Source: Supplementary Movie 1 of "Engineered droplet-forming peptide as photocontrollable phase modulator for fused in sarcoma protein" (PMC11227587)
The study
The authors designed a synthetic peptide, JSF1, made of a short fragment of the low-complexity domain of the protein FUS (residues 50-60) joined to six arginines through a linker that light can cut. They study its physical state in buffer, with and without light exposure, and its effects on FUS in vitro and in cells.

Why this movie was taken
It is part of the basic description of JSF1 on its own, in a test solution without cells. It goes with Fig. 1f: 3 mM JSF1, with the crowding agent PEG 8000 (30%) according to that figure legend. The rounded objects are JSF1 condensates. Imaging is differential interference contrast (DIC) in a glass-bottom dish with a 60x oil objective; there is no fluorescent marker, and the grey shading is optical contrast. No light-triggered cutting is mentioned for this movie. Single panel; the printed clock runs from 0 to 760 sec over 77 frames, so about 10 s apart. No scale bar is visible in the frames supplied.

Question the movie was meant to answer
How do JSF1 condensates behave over time in solution, alone and next to one another?

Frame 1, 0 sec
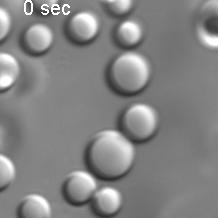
JSF1 has already separated from solution into peptide-rich condensates surrounded by a peptide-poor phase, and the movie will test whether these bodies behave as liquids. Each JSF1 molecule joins a FUS fragment, residues 50-60, to six arginines. In other work, this stretch of FUS includes a tyrosine-containing segment (SYSSYG) that can form weak, reversible contacts, and arginine-tyrosine attraction helps drive full-length FUS to condense. Similar contacts probably hold JSF1 together here, with PEG favouring them by taking up volume, although arginine charges should also make the peptides repel one another.

The condensates differ in size but have smooth, nearly circular outlines, as expected if interfacial tension has rounded a fluid body; a rounded shape alone cannot rule out a gel that set after rounding. DIC contrast shows that they differ optically from the surrounding solution, consistent with concentrated peptide. Several sit close together or appear to touch: the largest one abuts a neighbour, and a smaller pair lies just beside it, yet each keeps its own outline. Some may only overlap at different depths, since others are out of focus. If they are liquid and truly meet, they should fuse and relax into one sphere; the time this takes will reflect viscosity relative to surface tension.

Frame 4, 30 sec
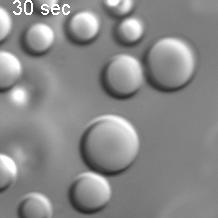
The JSF1 condensates behave as liquids: two touching pairs coalesce, and interfacial tension pulls each merged body back to a near-circle. The largest condensate takes in its upper neighbour and the small pair below becomes one body, both between 0 and 10 s. Each product has roughly the size expected if the two volumes were added, which favours fusion over drift or dissolution and makes a set gel unlikely for these bodies. No neck is caught, so joining and rounding take under 10 s. The weak FUS-fragment and arginine contacts must therefore rearrange within seconds.

The two products then sit side by side through 30 s without merging. Either they overlap at different depths, or a thin film of peptide-poor solution still has to drain and rupture, so starting fusion may be slower than rounding. A large condensate comes into focus by 20 s as the blurred body near it disappears. It probably settled from another plane, perhaps fusing on the way, and now nearly touches its neighbour.

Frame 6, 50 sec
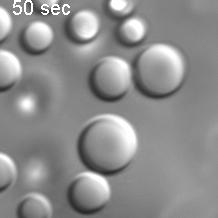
The JSF1 condensates stay separate through this interval, which shows that closeness alone does not make them fuse. The upper large condensate and its smaller neighbour travel together by roughly a quarter of the large one's diameter, keeping their spacing and sizes, while the lower pair hardly moves. Blurred condensates at another depth drift the opposite way, so this is not stage drift; slow local flow probably carries the bodies, with the upper pair moving as a unit because they sit in the same stream or are coupled by the thin layer of solution between them.

The smaller partner looks slightly flattened on the side facing the large one, as a soft drop pressed against a draining film would be, though overlapping DIC shading could mimic this. Another blurred body emerges from beneath an upper condensate without merging, showing that some apparent contacts are only overlaps in depth. Since earlier fusions finished within 10 s, the delay probably lies in making contact rather than in stiffening.

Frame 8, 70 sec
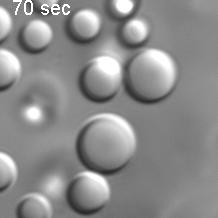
No JSF1 condensates fuse in this interval: they keep moving past one another as separate drops. The upper pair drifts on together at nearly constant spacing, but also turns slightly as the larger member moves down beside its partner. Such turning suggests bodies carried by uneven flow with solution still between them, rather than drops joined by a neck. The smaller partner still looks flattened on its facing side although the gap has not closed, so overlapping DIC shading becomes a more likely cause than contact pressure.

The blurred condensate that emerged earlier has drifted toward the smaller partner and now overlaps it. The bright cap there is probably its out-of-focus light rather than a change within the peptide phase, since the partner's size barely changes and no neck appears. Other blurred bodies move the same general way, consistent with a separate flow layer. The lower pair stays almost still and unfused, so either a depth offset or an undrained film remains possible.

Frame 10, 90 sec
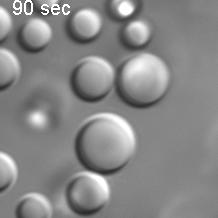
The JSF1 condensates again stay separate, and light crossing between them confirms that bodies at different depths can share the same outline without mixing. The bright cap moves off the smaller member of the upper pair, reaches the gap at 80 s, and by 90 s lies over the larger member's near side. Neither condensate changes size as it passes. This supports the earlier reading that the cap comes from an out-of-focus condensate rather than a change within the peptide phase. Its apparent crossing comes partly from the pair drifting the other way.

The pair keeps turning as it travels, with the larger member still descending beside its partner and pulling away from the small condensate above, so those two are not attached. The partner's facing side stays slightly flattened after the cap has gone, so that blurred body did not cause it; the neighbour's shading or a thin film still could. The lower pair remains nearly still and unfused, again probably limited by contact.

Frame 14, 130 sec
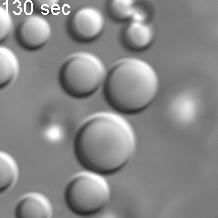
The JSF1 condensates remain separate, and the blurred body that overlapped the larger member of the upper pair proves to be a distinct condensate at another depth. It crosses that member, appears at its far edge by 110 s and is clear of it by 120 s, while the larger condensate keeps its size and outline. Similar bright patches leave the lower pair's smaller member and the condensate at the top edge. The latter now sits between two condensates like a bridge, but its steady travel and offset dark rim favour an out-of-focus body over a fusion neck.

The upper pair keeps its spacing while turning, and its larger member approaches the nearly stationary largest condensate, leaving only a narrow gap. Flow is probably bringing them together; fusion would still require matching depths and rupture of the solution film between them. The lower pair's continued separation still fits either a depth offset or an unbroken film.

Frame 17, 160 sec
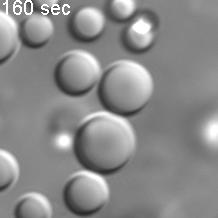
Two JSF1 condensates at the left edge of the view most likely fuse between 150 and 160 s. Both are still separate at 150 s; 10 s later one larger, smoothly rounded body lies there, while nearby condensates barely move. Part of it is outside the view, so its volume cannot be checked, and its centre lies nearer the upper partner than a simple merger predicts; an unseen third body or local flow may have contributed. Rounding within 10 s again fits a liquid, so the peptide contacts have not visibly slowed since the first fusions.

The upper pair's larger member has meanwhile closed its gap with the largest condensate, whose facing side looks flattened. Both keep their outlines, so a solution film may still separate them, though depth overlap or DIC shading remains possible. The apparent bridge at the top slides onto the lower of its two neighbours, leaving them separate, which supports an out-of-focus body rather than a neck.

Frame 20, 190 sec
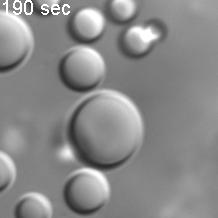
Two more JSF1 fusions occur, showing that the peptide phase still flows freely after three minutes. Between 180 and 190 s the upper pair's larger member merges with the largest condensate. The single, nearly round product is about 300 units across where the parents were about 220 and 248, matching their summed volumes; it may still be slightly longer along the line that joined the parents, as if the last of the relaxation were under way. At the left edge, the large body takes in its small neighbour between 170 and 180 s and expands into view, though its volume is cut off.

The first merger separates two timescales: the parents sat against each other for at least 20 s with distinct outlines, then joined and almost fully rounded in under 10 s. They therefore met at compatible depths, and their delay was probably drainage and rupture of the intervening solution film, which makes real contact flattening more plausible. The former smaller partner and the lower condensate remain separate beside the product. Near the top, the bright body emerges beyond its neighbour without fusing, again indicating another depth.

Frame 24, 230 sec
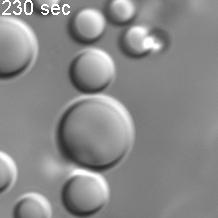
No JSF1 condensates fuse in this interval; instead, the large fusion product slides between its two smaller neighbours while all three keep their outlines and approximate sizes. The product moves left as the upper partner moves right, so by 230 s the three bodies form a nearly straight column with little visible space between them. Opposite motion of such close neighbours argues against a fusion neck. If they share a depth, a thin film of peptide-poor solution probably lubricates their movement, and local flow may drive it.

The lower neighbour stays nearly still, but its facing side becomes flatter as the product moves over it. This could be pressure across a film, although stray light from a blurred body entering the gap also brightens that rim. That body's dark shading spreads across the product's lower side without changing its size, consistent with a condensate at another depth. The lack of fusion for 40 s does not show stiffening, because no new contact has clearly opened.

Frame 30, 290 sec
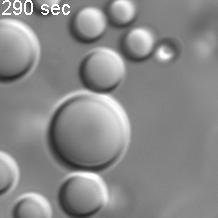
The large JSF1 product most likely fuses again, this time with a condensate above or below it. Between 240 and 250 s its diameter steps up by roughly 7%, or about a fifth in volume, while its neighbours keep their sizes. The dark shading over its lower side fades in the same step. A hidden drop slightly over half its diameter would supply that volume, whereas peptide uptake or ripening should be more gradual. This refines the last note: at least part of that shading probably came from a drop close enough to merge. The product is round again within 10 s, so it still behaves as a liquid after four minutes.

A separate blurred body crosses the lower neighbour and emerges beyond it by 290 s without enlarging it. The upper partner slides farther around the product, staying distinct despite almost no visible gap, which again fits an unbroken solution film or a depth offset. Near the top, the blurred body separates intact from its neighbour, so that overlap was not fusion.

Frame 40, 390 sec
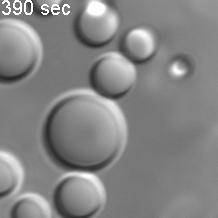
Another JSF1 fusion, between the two condensates near the top, shows the peptide phase can still merge and round after more than six minutes. They are separate at 370 s; by 380 s one near-circular body remains, about as wide as their summed volumes predict. Joining and rounding thus fit within 10 s, with no visible sign of ageing into a gel. The bright cap over this product comes from an out-of-focus body that arrived just before; it may have disturbed the pair, but has not visibly merged.

The upper partner slides around the large product until it meets the small, nearly still condensate above. It then looks increasingly flattened there while the smaller body stays round. Higher internal pressure in a smaller drop could indent a larger one across a film. However, this flattening, like that of the lower neighbour, lies under the adjacent body's dark rim, so DIC shading may explain both and contact pressure is less certain than I suggested earlier.

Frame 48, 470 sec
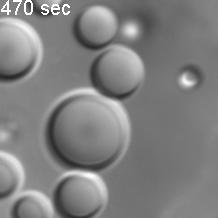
The upper partner and the small condensate above it fuse into one JSF1 drop between 400 and 410 s, so the peptide phase still flows readily after nearly seven minutes. The product's diameter, about 215 units against roughly 185 and 140 for its parents, matches their combined volume. It is already round at 410 s and then keeps its size, so opening and relaxation together took under 10 s.

The parents sat against each other, with the partner's facing side flattened, before joining, again consistent with slow drainage of a solution film followed by quick coalescence. Because they proved able to touch, real contact deformation becomes more plausible there than I allowed at 390 s, though DIC shading may still contribute.

The new drop remains distinct from the large product and now nearly meets the top condensate. The bright cap slides off that condensate without enlarging it, confirming a separate body at another depth.

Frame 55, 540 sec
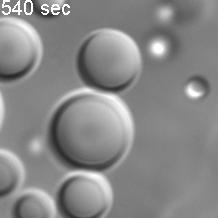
The JSF1 drop formed by the previous merger fuses with the top condensate between 530 and 540 s, so the peptide phase is still fluid after nine minutes. The product is about 260 units across, close to the 250-255 expected from parents of roughly 175 and 220, and it appears near their volume-weighted centre, as fusion predicts. Rounding cuts the pair's total surface area by roughly 15-20%, releasing the interfacial energy that drives the flow. Joining and rounding again fit within 10 s, so any ageing is too slight to show at this frame interval.

The parents sat nearly touching for about 60 s beforehand with little change in shape, consistent with slow thinning of a solution film before a sudden rupture. The new drop lies against the large product, whose facing rim looks flattened, but both keep their outlines. The lower neighbour also stays unfused despite prolonged closeness, so a persistent film or a depth offset remains possible there.

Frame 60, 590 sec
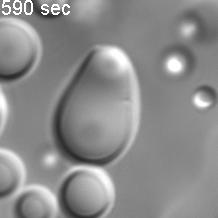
A JSF1 fusion is finally caught in mid-relaxation: between 580 and 590 s the top drop and the large product open into one continuous, pear-shaped body. Any concave neck has already filled in, and the pair's length has shrunk from about 590 to 490 units, roughly halfway to the 380 or so expected for the combined sphere. The smaller drop's end retracts much farther, as expected because its tighter curvature gives higher internal pressure that drives peptide into the larger drop. Unlike a stuck gel pair, the body is visibly flowing toward a sphere.

Viscous relaxation time grows with drop size, so catching this shape need not mean ageing; the rupture may also simply have come late in the interval. The parents sat pressed together for at least 40 s, so their flattened contact was probably real. The lower neighbour shifts toward the retracting body but stays unfused, probably drawn by the surrounding flow.

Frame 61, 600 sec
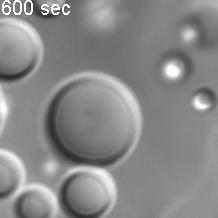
The fused JSF1 body finishes relaxing into a sphere by 600 s, so the peptide phase is still liquid after ten minutes. Its length falls from about 490 to 390 units while its width grows from about 360 to the same value, close to the 380 expected from the parents' volumes. Opening and rounding together took under 20 s. If the remaining elongation decayed exponentially, losing nearly all of it in 10 s implies a relaxation time of at most about 4-5 s; without a scale this cannot be turned into a viscosity-to-tension ratio.

The tapered end does almost all the retracting, as higher pressure under its tighter curvature would drive. The interior is now even, without a visible boundary, although DIC cannot show whether the two drops' peptides have fully mixed.

The lower neighbour barely moves and stays unfused with a flattened facing rim, so even flow from this relaxation did not open that contact.

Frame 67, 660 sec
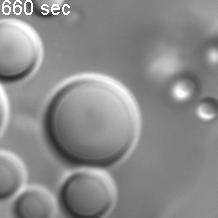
No in-focus JSF1 condensates visibly fuse in this interval, and the large product stays round at about 390 units across, so its relaxation was complete by 600 s. The lower neighbour keeps its flattened facing rim for another minute, still consistent with a persistent solution film or a depth offset.

The smaller bodies now suggest how encounters are supplied. Drift rises with defocus: the most blurred body travels about 330 units, the moderately blurred ones 90-130, the sharp small condensate about 40, and the large product less than 10. Such a speed gradient with depth fits shear flow over the dish bottom, with in-focus condensates probably settled near the glass and others carried past. The moderately blurred body sharpens as it closes on the small condensate, so it is probably nearing their plane.

The most blurred patch becomes irregular near 640 s, then broad; overlap and fusion at that depth cannot be distinguished. A tiny body disappears against the lower neighbour, but its volume is too small to show whether it merged.

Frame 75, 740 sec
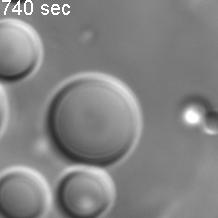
The JSF1 peptide phase still flows after twelve minutes: the two condensates in the lower left corner fuse between 720 and 730 s. Parents roughly 207 and 180 units across become one smooth, rounded body about 260 across. Their volumes predict about 245, a fair match given that part of it lies outside the view. Joining and rounding again fit within 10 s, although the parents' rims had already met by about 600 s and stayed distinct for some two minutes, so opening the contact is still the slow step.

The moderately blurred body meets the small sharp condensate but both keep their outlines through 740 s, probably because they still lie at different depths. The most blurred patch passes behind them and is gone by 730 s; it may have left the view or merged.

A bright spot appears inside the lower neighbour's outline by 680 s and drifts across it without any step in its size. It continues the path and pace of the tiny body that had just reached that edge, so it is probably the same droplet passing above or below rather than something inside the peptide phase. The lower neighbour still has not fused with the large product, whose size is steady.

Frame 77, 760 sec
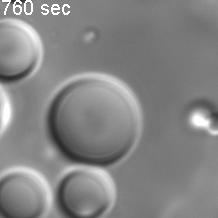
No JSF1 condensates visibly fuse in the last 20 s: the large product and the recent lower-left merger keep their sizes and round outlines, as relaxed liquid drops should. The lower neighbour still holds its flattened rim against the large product. Its contact therefore never opens during the movie, and a persistent solution film and a depth offset both remain possible.

The moderately blurred body drifts farther over the small sharp condensate, and a bright bridge now links them. Overlapping out-of-focus light could produce it, and neither body rounds toward the other, so this is not yet evidence of a fusion neck. A tiny droplet above the large product sharpens, probably nearing the focal plane.

The bright spot in the lower neighbour reaches its lower rim at an unchanged pace. Because its path began outside this condensate, it is most likely a droplet passing at another depth rather than an inclusion, although it does not emerge before the movie ends. The left-edge condensate's rim brightens progressively from 740 to 760 s. It was similarly bright around 600-660 s, so a passing body or a change of its position relative to focus is as likely as a fusion out of view.

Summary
JSF1 forms peptide-rich drops whose molecules probably attract one another through weak, reversible FUS-fragment and arginine contacts, with PEG favouring condensation. The drops already exist at 0 sec, so their formation is not shown. Local flow carries drops together, a film of solution between them probably thins and breaks, and interfacial tension then pulls the joined peptide into one sphere.

About eleven fusions are visible or strongly suggested: two by 10 s, others by 160, 180, 190, 250, 380, 410, 540, 590 and 730 s. The 160 and 250 s events are less certain, because part or all of a parent was out of view or focus. Several products match their parents' summed volumes. In nearly every case joining and rounding are complete, or almost so, within one 10 s interval; the largest pair needs between 10 and 20 s. In contrast, some pairs wait tens of seconds in apparent contact, and the lower-left pair about two minutes. The largest drop grows through successive mergers and, after its pear-shaped fusion at 590 s, is round by 600 s. Fewer, larger drops remain at 760 s.

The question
JSF1 condensates behave as liquids: alone they stay round, and together they can fuse and relax. The movie answers this clearly for touching, in-focus drops. The best evidence is 580–600 s, where a pear-shaped body flows into a sphere; 0–10, 180–190, 400–410 and 530–540 s add rapid fusions with approximately conserved volume. Fusion at 720–730 s, again within 10 s, shows no obvious hardening over twelve minutes.

The answer is partial on other points. Closeness does not guarantee fusion, and one plane cannot always separate contact from depth overlap. Without a scale or faster frames, viscosity cannot be derived, and modest ageing could be missed. Molecular exchange and light response are not tested.

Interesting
First, some drops widen slowly without visible fusion. The lower neighbour becomes about one and a half times as wide between 20 and 760 s, which would more than triple its volume if it were a sphere, and several small upper drops widen by about a tenth. The large product changes by only about 2% between 250 and 580 s. Spreading on glass, peptide uptake or small unseen mergers could explain this. So could a focal plane sinking toward the glass, which would reveal more of small settled drops than of large ones. Ripening alone should shrink the smallest drops. Confidence in real growth is low. Z-stacks on passivated glass would test it.

Second, the lower neighbour lies against the large drop, or its predecessor, from 10 s to the end without fusing, even while other pairs merge and after flow from the 590 s fusion shifts it. Charge repulsion or a trapped film might stabilise the contact (moderate to low confidence, as depth offset remains possible). Z-stacks, and optical tweezers at varied salt, would separate these.

Third, a short line juts in from one edge of the fusing body near its former junction at 590 s. It could be trapped solution or line-by-line image capture during motion, which would also distort the apparent shape (low confidence). High-speed camera imaging with a dye excluded from the condensates would distinguish them.

